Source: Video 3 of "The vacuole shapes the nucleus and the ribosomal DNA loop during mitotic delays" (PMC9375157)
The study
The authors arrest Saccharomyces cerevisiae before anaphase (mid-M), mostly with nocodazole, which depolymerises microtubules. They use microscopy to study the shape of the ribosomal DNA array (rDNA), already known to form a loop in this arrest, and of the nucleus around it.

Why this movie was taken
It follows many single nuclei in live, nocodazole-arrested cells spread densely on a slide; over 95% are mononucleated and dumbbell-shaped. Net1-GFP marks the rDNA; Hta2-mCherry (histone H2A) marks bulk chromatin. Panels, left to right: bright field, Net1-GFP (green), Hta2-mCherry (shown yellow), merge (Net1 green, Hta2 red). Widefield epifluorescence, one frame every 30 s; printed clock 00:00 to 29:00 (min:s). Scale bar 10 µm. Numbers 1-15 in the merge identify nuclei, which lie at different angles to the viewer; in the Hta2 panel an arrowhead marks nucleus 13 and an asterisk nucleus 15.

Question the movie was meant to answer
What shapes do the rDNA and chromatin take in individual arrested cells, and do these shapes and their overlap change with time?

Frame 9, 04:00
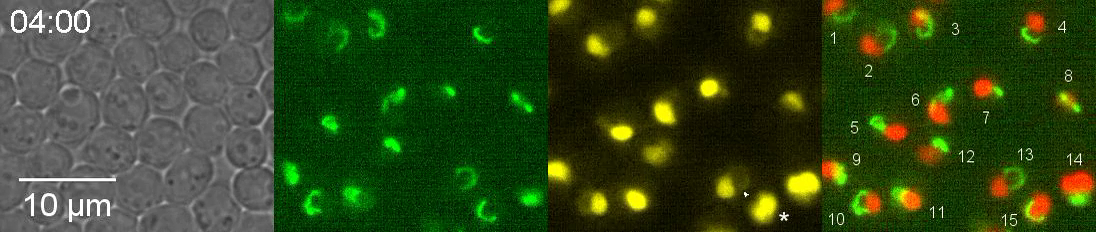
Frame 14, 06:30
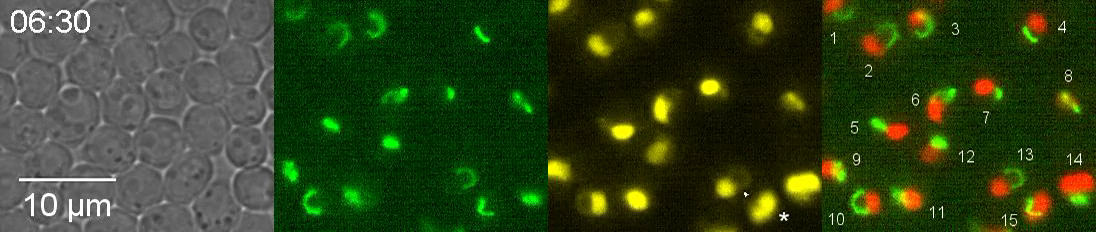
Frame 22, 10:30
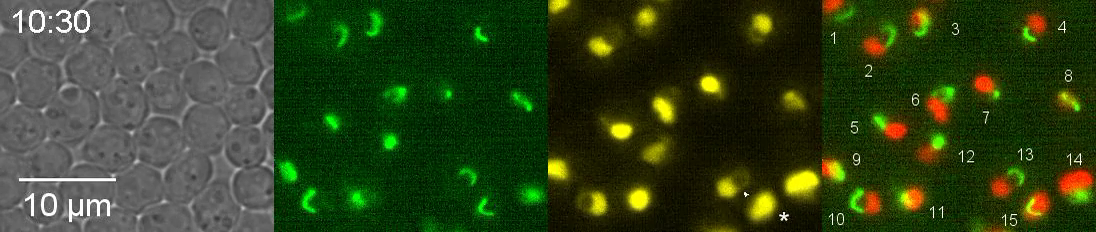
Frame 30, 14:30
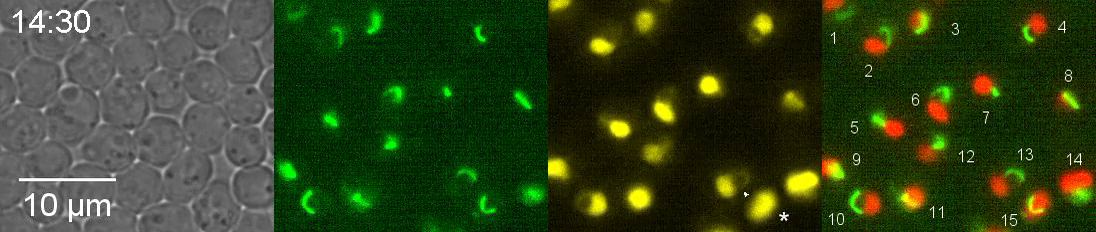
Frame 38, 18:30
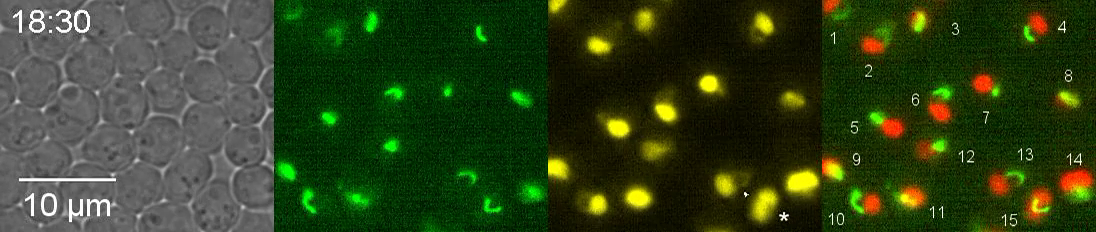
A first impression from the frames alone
The gap under the rDNA seems to shrink along with the arc, so what fills it might set loop size. Seen: in 10 the Net1 arc and faint rim border a dark gap that is clear around 08:00-13:00 and much less open once the rDNA is a comma after about 22:30. In 13 the gap is smaller late than early, although still present at 26:30. Established elsewhere: the vacuole can lie under the loop in this arrest. Inference: instead of the array compacting itself, the body it wraps could shrink or withdraw, for instance as medium or osmolarity changes on the slide, letting the loop collapse. Cause and effect could also be reversed.

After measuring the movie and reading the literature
The rDNA loop shortens before its gap closes
In two arrested yeast nuclei the ribosomal DNA arc lost a quarter to a half of its length while the dark space beneath it was still open, so shrinkage of that space does not look like what started the collapse there.

What could not be tested comes first. The movie has no vacuole or envelope marker, so whether a shrinking vacuole drives the collapse cannot be tested directly. A circle fitted to the arc is also not enough by itself: my synthetic test showed that tilting a loop about its base imitates length loss at constant radius.

In a nocodazole arrest the ribosomal DNA forms an arc away from the bulk chromatin, with vacuole in the space beneath (Fig 4, S4). The first reader saw this space shrink with the arc in nuclei 10 and 13 and proposed that its contents withdraw. The smaller space at the end is real in both. It is also already in the source: the Video 3 legend says that loops contract almost synchronously and that the space under the loop is reduced.

The timing differs from the proposal. In frames 25-36 nucleus 10 had lost 28% and nucleus 13 51% of arc length, with radius ratios of 1.04 and 1.00. The far edge of the arc stayed at the same distance from the bulk, or slightly farther, while the near ends withdrew, which simple tilt does not predict. Radius dropped for good only later. Then the nuclei differ: in 13 the arc pulls inward from a faint rim that moves less; in 10 the bulk edge advances.

This holds for 2 of 7 fitted loops, and only nucleus 10 is clean in every window, because 13 had a passing radius drop to 0.84. Nuclei 3 and 4 show length loss at constant radius but their far edge moves in, so tilt remains possible. Nucleus 15 loses radius with length, as does 2 by frames 25-36, and 6 could not be fitted. Video 1 gives the same order in one loop, also without excluding tilt; Video 4 ends before contraction.

The likeliest cause is shortening of the array itself under stress (about 60%). The authors told reviewers that live-imaging stress contracts loops in movies 3 and 4, rapamycin contracts established loops and heat shortens them. That is inference for this movie. Vacuole shrinkage as the starter (about 15%) is weakened by vacuole mutants that keep loops and by a vacuole without a loop after rapamycin co-treatment, but loss of vacuole function does reduce loops, and a late role is open.

What remains new is small: the order of length and gap in two nuclei, which I did not find in print. Three-dimensional time-lapse with vacuole membrane and envelope markers would decide it.

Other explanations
1. A shrinking or withdrawing vacuole starts the collapse (the reader's reading), about 15%. For: vacuoles fill the gap (Fig 4, S4); vma1Δ and pep12Δ vac17Δ reduce loops; nuclei 15 and 2 lose radius with length; the late phase in 10 and 13 would fit. Against: in 10 and 13 the curve persists while length is lost; four vacuole mutants keep loops (Fig 7L, S8A); a vacuole is present without a loop in nocodazole plus rapamycin co-treatment (Fig 7A). A late contribution is open.
2. Tilt of the loop, about 15% as main cause. For: my synthetic test shows base tilt mimics length loss at constant radius; far edge comes in for 2, 3, 4; Fig 1C shows the same loop as bar or horseshoe by view; the legend notes view changes. Against: far edge stays in 10 and 13; the legend reports near-synchronous contraction. I withdraw my earlier statement that tilt could not give this pattern.
3. Osmotic shrinkage from drying, about 5%: cell spacing unchanged, but single-cell and vacuole volume not measured.
4. Bleaching or focus loss, about 5%: Net1 peak rises and total is largely kept, but only one plane was taken.

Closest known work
Nearest: PMC9375157 (source, opened in passages): same movie, same contraction and gap reduction; what is left is the order of length and radius in two nuclei. PMC6721496 (opened in passages): stress compacts the rDNA loop in nocodazole; no live gap or order. PMC7054013 (opened in passages): heat rapidly and reversibly shortens the mitotic loop without extra condensin recruitment; fixed cells, no vacuole. PMC10298490 (opened in passages): review, vacuole as scaffold for the loop; no contraction order. PMC5884360 (heat- and TORC1-dependent loop condensation): not in the open collection, known only through citations. PMC7866036 (hyperosmotic shock and nucleolus): abstract only.

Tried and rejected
Earlier claim of "four of five well-fitted nuclei": dropped, since it left out nucleus 2 after seeing the result and did not test tilt. Synthetic tilt test came out against radius as a sufficient measure, so the far-edge test was added. Width does not separate the models. Nucleus 6 and late comma-shaped arcs: spans near 360 are failed fits. Nuclei 1, 9, 11, 14: no measurable arc. Hta2 dip in 13: no clear relation to length (rho -0.23, p 0.18), and over all frames rho in 10 is +0.48 and in 13 +0.24, which is the shared end state the reader saw; p values ignore autocorrelation. Bars 8 and 5 shorten (2.98 -> 1.65, 1.62 -> 1.22 µm) but may be edge-on loops, so they are not clean no-vacuole controls. Vacuole in bright field: hidden by the scale-bar label in 10, unclear in 13.

